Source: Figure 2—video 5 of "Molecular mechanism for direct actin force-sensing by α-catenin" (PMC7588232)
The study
The authors use purified proteins, with no cells, to ask whether force on actin filaments affects binding by the actin-binding domains (ABDs) of two related adhesion proteins, vinculin and α-catenin. In their TIRF assay, motors fixed to the glass hold fluorescent actin filaments. Without ATP the motors are in rigor and anchor the filaments; ATP activates them. The main assay mixes myosin V and myosin VI, which move in opposite directions along actin.

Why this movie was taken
It is a single-motor version, with only myosin VI (minus-end directed) and wild-type human vinculin ABD (2 µM). Left: rhodamine-labelled actin. Right: vinculin ABD, labelled with JF-646 through a Halo tag. Top: without ATP. Bottom: with ATP, recorded later in the same chamber; whether it is the same field is not stated. The top right label reads "+ATP", but the caption says the top row is without ATP, so the label is probably a mistake. Printed clock 0 to 99 s. Scale bar 20 µm.

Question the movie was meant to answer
With only one motor type, how do the actin filaments and the vinculin ABD signal on them compare without and with ATP?

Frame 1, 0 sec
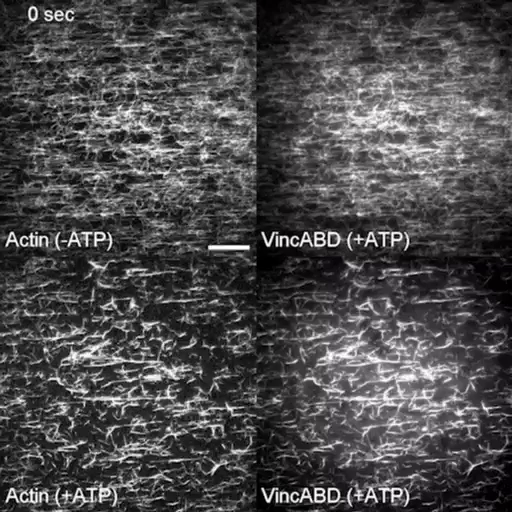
This is a reconstituted adhesion-cytoskeleton contact with three proteins: actin filaments, myosin VI fixed to the glass, and the vinculin ABD, which in cells couples adhesions to actin. Without ATP, myosin VI heads lock onto actin in rigor and pin the filaments. With ATP, the heads cycle and step toward minus ends, so the filaments should glide plus end first. With no myosin V pulling the other way, a freely gliding filament should carry little sustained tension, although drag, stalled heads or crosslinks to neighbours could still load it. The experiment asks whether motor activity under these conditions changes how much ABD sits on actin.

Without ATP, the filaments form a dense mat, many lying along a common axis, probably set by flow during loading. The ABD traces the same mat, so it binds actin that motors are not actively pulling.

With ATP, the network is already different at clock 0: sparser, with short curved pieces and thick, bright strands separated by bare glass. Motors have probably moved, broken or released filaments, and the ABD may have helped gather them, since vinculin tail bundles actin in other assays. The ABD marks these strands too, but they also hold more actin, so their brightness alone does not show tighter binding. A still frame cannot show gliding.

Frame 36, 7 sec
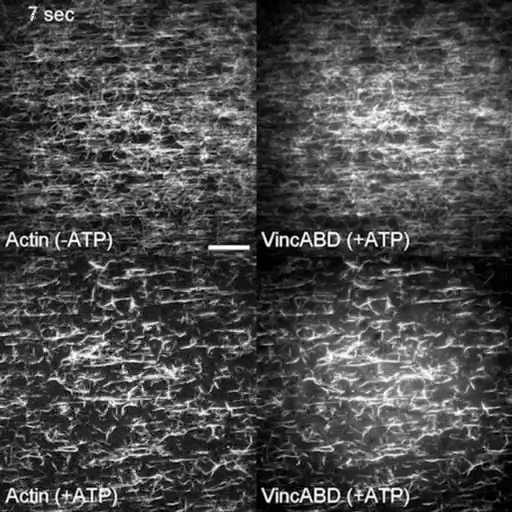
With ATP, myosin VI is now moving the actin, but only slowly and locally. Many short filaments shift and bend over these seven seconds, while the long thick strands largely keep their positions. Near the centre, one compact bundle thins beside a branched cluster, and the ABD signal changes with it, so the ABD stays associated with the actin as it is rearranged.

Short pieces with ATP shift at about 0.1 µm/s, the fastest at about 0.3 µm/s, against an apparent 0.03 µm/s without ATP. These shifts mix gliding with bending, but they are of the order expected, since human myosin VI moved actin at about 0.055 µm/s in one gliding assay (PMC11040104). Sliding should therefore carry a filament about a micrometre in this interval. The thick strands are probably held by filaments of mixed polarity pulling against each other, by ABD crosslinks or by inactive heads. Some filaments could therefore carry load even with one motor type.

Without ATP, both actin and ABD stay fixed, as rigor anchoring predicts. This supports motor activity, rather than flow or drift, as the source of motion. Neither condition shows a clear gain or loss of ABD relative to actin.

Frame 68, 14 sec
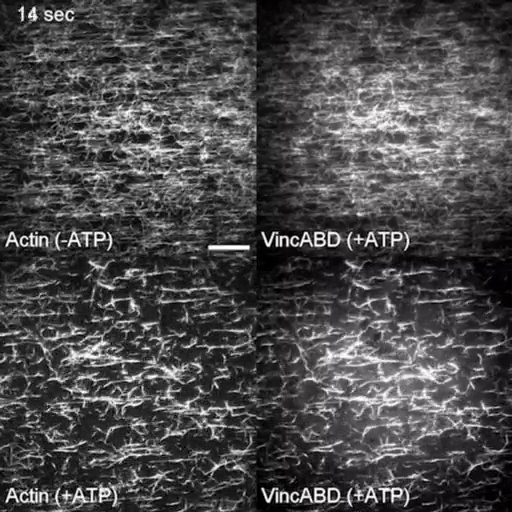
Myosin VI keeps rearranging the actin piecemeal in ATP: short filaments bend and slide past one another, and the branched cluster near the centre loosens and reshapes, while most of the thick strands hold their places. The network does not drift as a whole, so the filaments are probably moving according to their own polarity and local attachments.

One change is too fast for gliding. Left of the central bundles, a strand roughly 20 µm long becomes visible across the common axis within a few seconds, whereas lengthwise gliding should cover only a micrometre or two. A loosely held filament or bundle probably settled into the thin TIRF layer or swung sideways against the glass. The ABD marks it too, so it either arrived with ABD bound or acquired it quickly.

Without ATP, the rigor-held mat and its ABD remain unchanged. With ATP, ABD still follows actin, with no obvious selective enrichment on moving filaments.

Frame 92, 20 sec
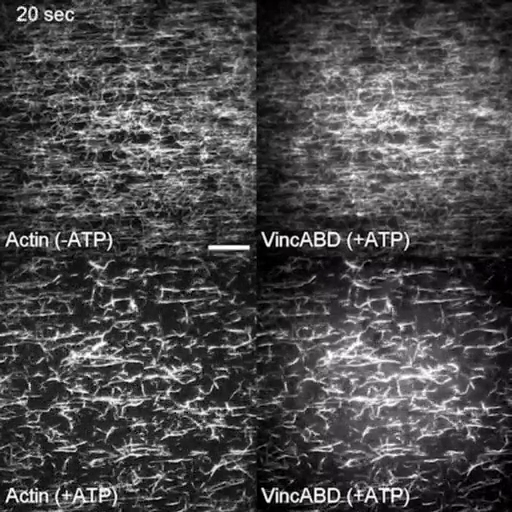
Myosin VI keeps turning the actin over locally in ATP, and the transverse strand that appeared left of the central bundles has now been lost. It thins and breaks up over a few seconds, leaving only short pieces by 20 s, and its ABD signal goes with it. Such a brief stay fits a strand held by few motors that partly lifted out of the TIRF layer, although severing or sliding apart could also explain it.

Elsewhere, the left end of the upper of two long parallel strands is joined to its lower neighbour by an upright arm. The strands barely move sideways, but the upper one thins along its length and opens a gap of about 3 µm. A strand held at its end while motors act elsewhere could part in this way, and the ABD could help hold the contact at the left, but the frames cannot show a crosslink or the force.

Without ATP, the rigor-held mat is unchanged. The ABD still appears and disappears with actin, which gives no sign that motor activity changes its binding.

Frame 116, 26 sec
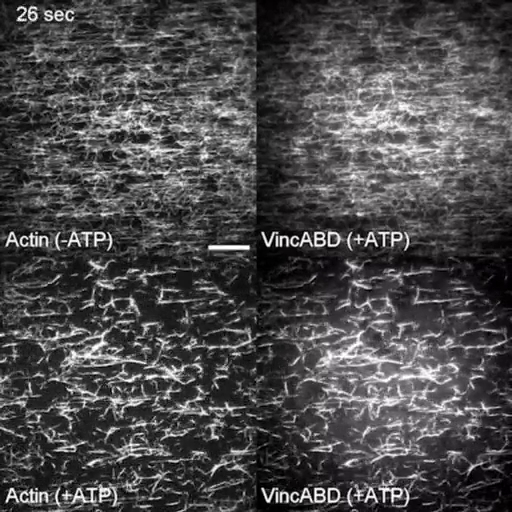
Myosin VI activity in ATP now widens the break in the upper of the two parallel strands. The gap, about 3 µm wide at 20 s, reaches about 9 µm within roughly two seconds and then holds, leaving a hooked left piece and a right piece, each about 10 µm long, while the lower strand stays put. Some 6 µm lost this fast is more than gliding should manage, so the stretch beside the break probably detached or lifted out of the TIRF layer. That both remaining pieces keep their places suggests they are better held, by motors or perhaps by ABD crosslinks.

Nearby, the compact knot at the right corner of a box-shaped cluster loosens: it spreads, then resolves into slender strands with a tail, as if its filaments are sliding apart or leaving. The dense cluster left of the centre keeps its overall position, which fits uneven anchoring.

The ABD signal is lost with the actin of the gap and stays on both pieces. Without ATP, actin and ABD remain fixed. I still see no ABD gain or loss separate from actin.

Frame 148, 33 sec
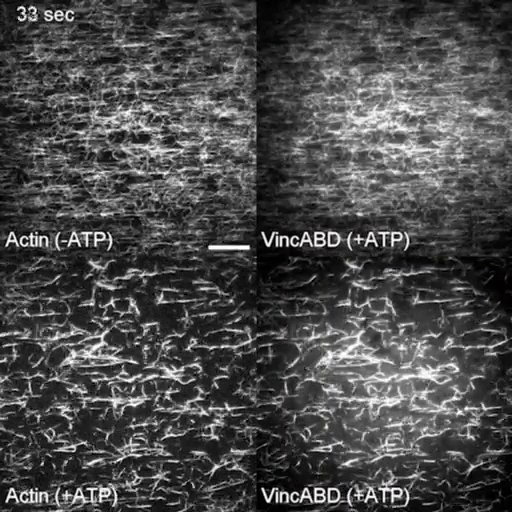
Myosin VI in ATP goes on remodelling the actin slowly, with most long strands holding their places while their loose ends and neighbours reorganise. The two pieces of the broken parallel strand stay where they were: the hook keeps its upper arm and its contact with the lower strand, although the corner weakens, so that end remains held. The dense cluster's long right-hand strand reaches out toward the bundle on its right for most of the interval, then shortens by about 4-5 µm in the last second or so. That is too quick for gliding, so the tip probably detached or broke. Beyond its tip, short filaments form a dotted column, perhaps fragments lying in a row, although compression may exaggerate this.

Below, short pieces line up along the long horizontal bundle into a straighter, brighter strand, perhaps gathered by motors and held by ABD crosslinks. ABD brightens there too, as expected from more actin, and is lost with the retreating tip. Without ATP, the rigor-held mat and its ABD stay fixed.

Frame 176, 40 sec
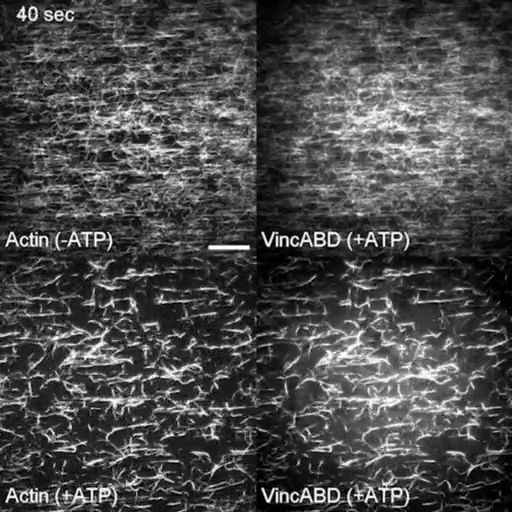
Myosin VI in ATP is still sliding and bending the actin locally, and over these seven seconds some short pieces become longer strands. Low in the network, scattered pieces give way to one nearly continuous strand roughly 25-30 µm long, curved into a hook at one end. Pieces already lay along much of that path, but about half of the remaining gap of some 7 µm closes within about a second, near 35 s, and the rest over the next several seconds. The first step is too fast for gliding, so part of a filament probably settled into the TIRF layer, with slides completing the overlap. The bend fits an end pushed by motors against a held section, though a filament that settled already curved would look the same. Left of the dense cluster, a short diagonal strand lengthens by a few micrometres, probably by sliding or settling.

The dense cluster's long right-hand strand retreats by only about another 3 µm, slow enough for gliding this time. The dotted column beyond it stays fragmented.

ABD marks the newly continuous strands too, with no obvious excess over their actin. Without ATP, both proteins stay fixed, so this turnover still depends on active motors, while ABD binding needs no motor activity.

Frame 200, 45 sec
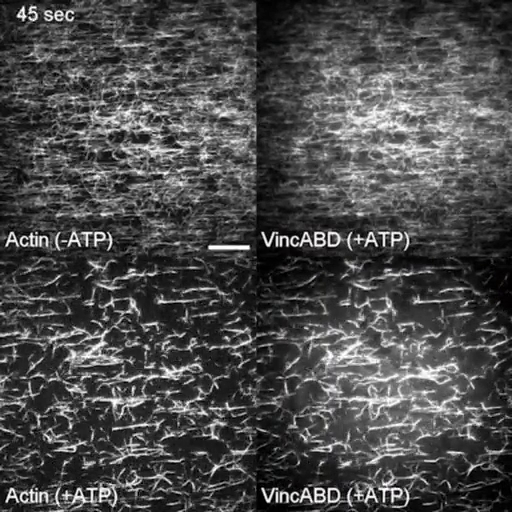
Myosin VI in ATP keeps reshaping the actin mainly at strand ends, while the middles of the long strands stay anchored. The low strand that had become continuous by 40 s keeps its bend for most of this interval, then loses it in the last second or two, leaving a nearly straight section in place. Several micrometres vanishing that quickly suggests the bent end broke off or lifted out of the TIRF layer, rather than being pulled straight by gliding. Bending by motors against a held section could strain such a joint, but no break is resolved.

The dense cluster's long right-hand strand also becomes shorter. Its tip first curves toward the strand below, then disappears, consistent with a poorly held end swinging away or detaching. From the cluster's upper corner, short pieces meanwhile align into a thin diagonal strand that points to the box-shaped cluster above and nearly reaches it by 45 s.

The ABD is lost with the actin of the bend and remains on the straight section. Without ATP, both proteins stay fixed. Bending alone therefore produces no obvious ABD enrichment here, although the force on these filaments is unknown.

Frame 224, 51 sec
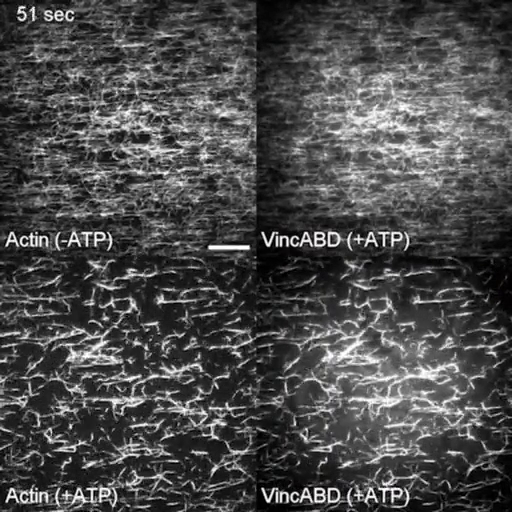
Myosin VI in ATP now undoes part of the low strand it had helped build, while elsewhere it parts and rejoins another. The straight section low in the network loses roughly its left third at about 47 s, leaving about 15 µm in place. Some 7 µm lost in about a second is too fast for gliding, so that end probably broke off or lifted out of the TIRF layer. Its anchoring was therefore weaker than that of the rest.

Up and left of there, the diagonal strand parts from the dense cluster at its base for about two seconds, near 46-47 s, then joins it again and by about 50 s runs on to the box-shaped cluster above. The break and repair occupy the same few micrometres of path, which fits a stretch that lifts briefly out of the TIRF layer or slides out of overlap and back, perhaps helped by ABD crosslinks. Below the centre, side branches of the horizontal bundle become fewer while its main axis stays put.

ABD follows the actin in both the loss and the joining, and without ATP the rigor-held mat stays fixed. Again, filament motion alone brings no obvious ABD enrichment.

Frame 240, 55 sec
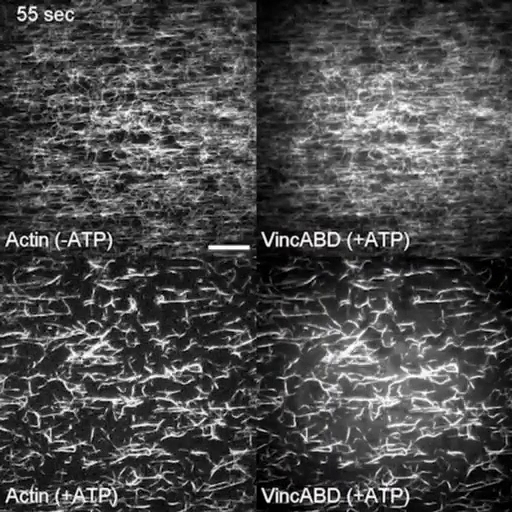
Myosin VI in ATP briefly loosens the diagonal join to the box-shaped cluster. From about 52 s a stretch of roughly 3-5 µm near its upper end fades, with the ABD weakest there at 53-54 s. By 55 s the ABD again traces a curved link across the gap, while the actin there is still faint. The lower part next to the dense cluster stays well defined throughout. Such a short loss and return fits a stretch that bends aside or lifts from the TIRF layer rather than a severed strand. Beside it, a small side strand curls into a loop over the same seconds, perhaps bent by motors against a held section.

Across from this, on the other side of the dense cluster's top, pieces begin to line up along a second diagonal path by 55 s, visible in both actin and ABD. The horizontal strands in the dense cluster thin slightly, while the bundle near the centre keeps its main axis and its hooked right end.

ABD still follows the surviving actin, with no separate gain; the two panels may not be exactly simultaneous. Without ATP, both proteins remain fixed.

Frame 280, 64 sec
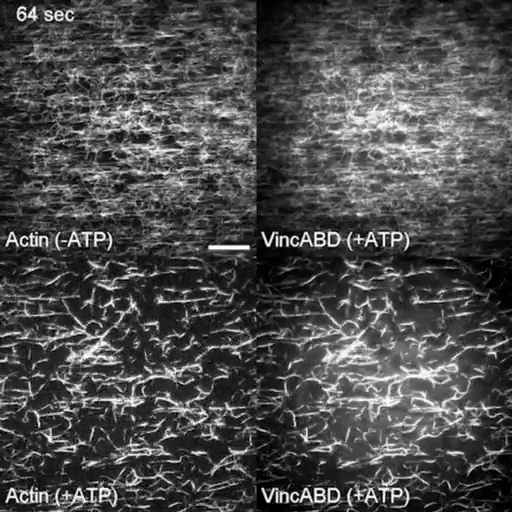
In ATP, the actin rejoins where it had just thinned, as myosin VI keeps shifting filaments. The diagonal strand spans the gap to the box-shaped cluster again in the actin by about 57 s, then straightens and stays through 64 s. Recovery along nearly the same path fits a filament that briefly bent aside or lifted from the TIRF layer, though a new one could have replaced it.

A second strand, roughly 20 µm long, becomes continuous from about 57 s and reaches the top of the dense cluster from the other side over the next few seconds. Pieces at both ends of its path were already visible at 55 s. Its middle, some 4 µm, fills in within about a second, too fast for gliding, so that part probably settled or swung onto the glass, and motors or ABD crosslinks may now hold the whole. The bundle near the centre keeps its hooked right end.

ABD marks both strands, again without obvious excess over actin. Without ATP, both proteins remain fixed.

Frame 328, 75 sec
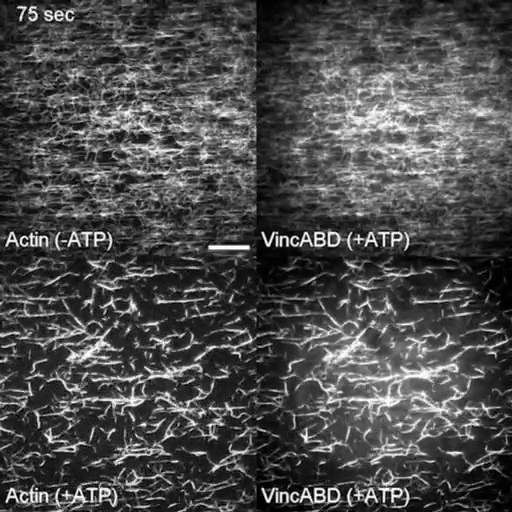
Myosin VI in ATP undoes the rejoined diagonal strand again, this time for longer. A gap of about 3 µm opens near its upper end from about 66-67 s, is complete by about 70 s and stays open through 75 s, while the rest remains in place, fixed in the dense cluster. The recovery I described at 64 s was therefore temporary. Repeated loss and return of the same stretch fits a weak overlap moving in and out of the TIRF layer, although this second loss could be a break.

By contrast, the strand that arrived on the other side of the dense cluster keeps its place, so motors, possibly helped by ABD crosslinks, probably hold it more firmly. Low in the network, a long strand frays and thins at its left end, while the horizontal bundle below the centre keeps its main axis.

ABD disappears with the lost actin and persists on the anchored strands, still without obvious separate enrichment. Without ATP, both proteins stay fixed.

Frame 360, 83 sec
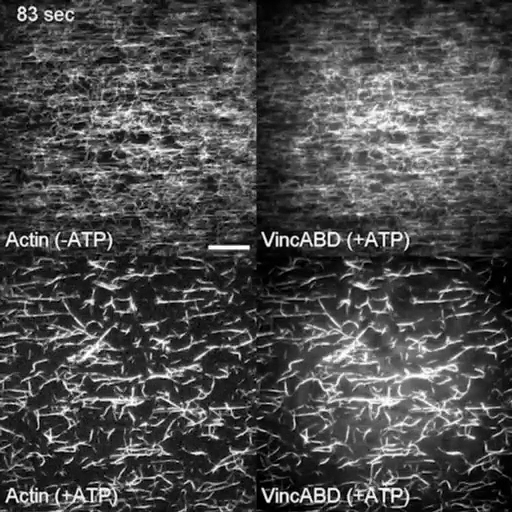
Myosin VI in ATP is now consolidating the dense cluster. Short pieces along its diagonal axis draw into a narrower, straighter strand that keeps its place through 83 s. Its upper tip does not advance; it recedes by a micrometre or less at about 79 s, so the gap to the box-shaped cluster remains open. Pieces already lay along this path, so short slides could align them, and ABD crosslinks may help zip them together. In other work, activated vinculin zips neighbouring filaments into bundles of uniform or mixed polarity (PMC7682986).

The strand that arrived on the other side keeps its place, which supports firm anchoring. In the horizontal bundle below the centre, the main axis and its upright side branch stay, the branch losing little more than its free tip, and to its right loose filaments become a clearer crossing.

The ABD sharpens with the diagonal strand, as expected if it simply follows the actin. Without ATP, both proteins stay fixed.

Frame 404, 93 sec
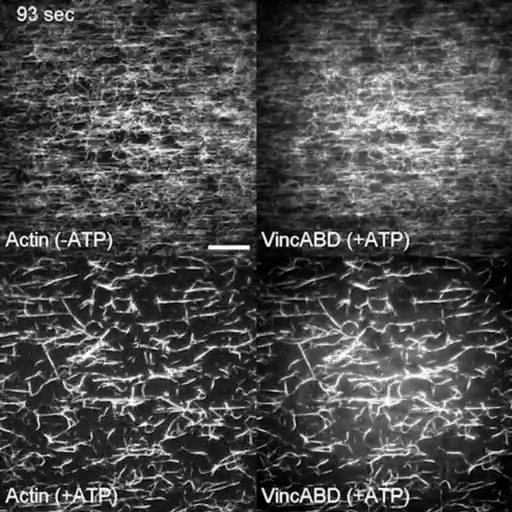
Myosin VI in ATP again leaves the dense cluster's main strands in place while their ends and neighbours shift, and one new strand is captured at the glass. Nearly straight and roughly 18 µm long, it appears left of the dense cluster between about 91 and 93 s, lying across the common axis. Gliding should cover well under a micrometre in that time, so a filament or thin bundle probably swung or settled into the TIRF layer, as I inferred for the transverse strand at 14 s. It could prove equally brief.

The dense cluster's diagonal strand keeps its position, but its upper tip runs on into a sideways curve instead of rejoining the box-shaped cluster, which fits a free end steered by local motors. At the crossing right of the horizontal bundle, a long curved filament parts from its outer stretch, while the crossing itself stays.

ABD marks the new strand as soon as it is visible, without obvious excess over actin. Without ATP, both proteins stay fixed.

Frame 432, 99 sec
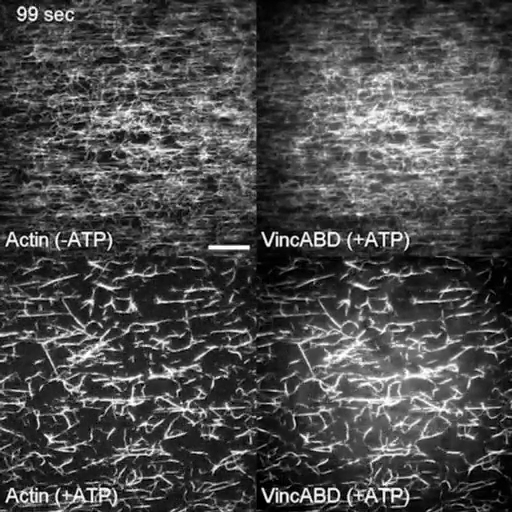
Myosin VI in ATP keeps the network in slow local turnover to the end, and the strand captured at 93 s proves more durable than I suggested it might be: it holds its position through 99 s, so motors or ABD crosslinks probably now anchor it. Right of the dense cluster, a horizontal strand gains a bent left end, and by 98-99 s a faint filament bridges from it to the cluster's upper side. Some 10 µm spanned in a few seconds is more than gliding should cover, so it probably settled or swung in. Short upright filaments nearby fade.

Across the movie, rigor myosin VI holds a dense, static, ABD-decorated mat, whereas ATP-driven myosin VI bends, joins and loses strands in a sparser network, and the ABD comes and goes with the actin. Background-corrected ABD per actin, in display units, starts about equal in the two rows. It stays flat without ATP and creeps up by roughly a tenth with ATP, also on actin that stays in place. Tighter binding could do this, but so could uneven bleaching or the thinning network, since vinculin occupancy was higher on sparser actin elsewhere (PMC7682986). ABD binding therefore needs no motor activity, and one motor type brings at most a small gain. Tension is unmeasured, so this does not test sustained opposing pull.

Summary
Myosin VI on the glass both holds and moves actin, while the vinculin ABD binds along the filaments. Without ATP, rigor heads pin a dense mat, and actin and ABD keep the same pattern from 0 to 99 s. With ATP, the network is already sparse and broken up at 0 s, probably because cycling motors have moved, fragmented or released filaments.

Long strands stay anchored while shorter pieces slide and bend at about 0.1 µm/s. One long strand breaks, its gap reaching about 9 µm by 26 s while both remaining pieces stay. A low strand becomes continuous by about 40 s, then loses its bent end and a third of its straight section by 51 s. A diagonal strand from the dense cluster repeatedly parts and rejoins between 45 and 64 s, then stays parted from about 70 s. From 75 to 83 s the dense cluster tightens, and a strand captured by 93 s is still held at 99 s. Changes of several to 20 µm within a second or two are too fast for gliding and probably reflect detachment, breakage or settling. ABD follows actin throughout.

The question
Partly. Without ATP, actin is a dense, fixed mat that the ABD decorates; with ATP, it is sparser and rearranging, and the ABD still marks the same strands (compare 0, 45 and 99 s). Binding therefore needs no motor activity. Background-corrected ABD per actin starts within a few per cent in the two rows (about 0.71 and 0.73 in display units), so one motor type brings no large gain or loss. It stays flat without ATP but rises to about 0.8 with ATP by 75–99 s. The paper's companion movie with myosin VI and α-catenin ABD shows mostly haze, so the strong filament pattern here reflects vinculin ABD binding. Unknown display scaling, bleaching, a thinning network and possibly different fields limit the comparison. Tension was not measured, and this movie has no opposing motors.

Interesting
1. With ATP, the network coarsens: connected stretches of actin lengthen by about a third on average and clear gaps grow from about a quarter to over a third of the area between 0 and 99 s. Motors may gather filaments that ABD crosslinks hold. Fairly sure of the coarsening, unsure of the cause. Test: omit ABD or use a bundling-deficient mutant.

2. ABD per actin creeps up by roughly a tenth with ATP, also where actin stays in place, but not without ATP or in the companion myosin V movie. Binding could strengthen on loaded or thinned-out actin; vinculin occupancy was higher on sparser actin in other work (PMC7682986). Moderately sure of the rise, unsure of its meaning. Test: repeat on raw intensities with bleaching controls and matched actin densities.

3. Long strands persist while neighbours detach, despite a single motor type. Mixed polarity, crosslinks or inactive heads could anchor them, so some might carry load; myosin VI heads acting as tethers have been proposed to compress filaments even without an opposing motor (PMC13233326). Sure of the persistence, unsure of the anchor. Test: mark filament ends to read polarity, remove inactive heads and cut strands by laser to look for recoil.

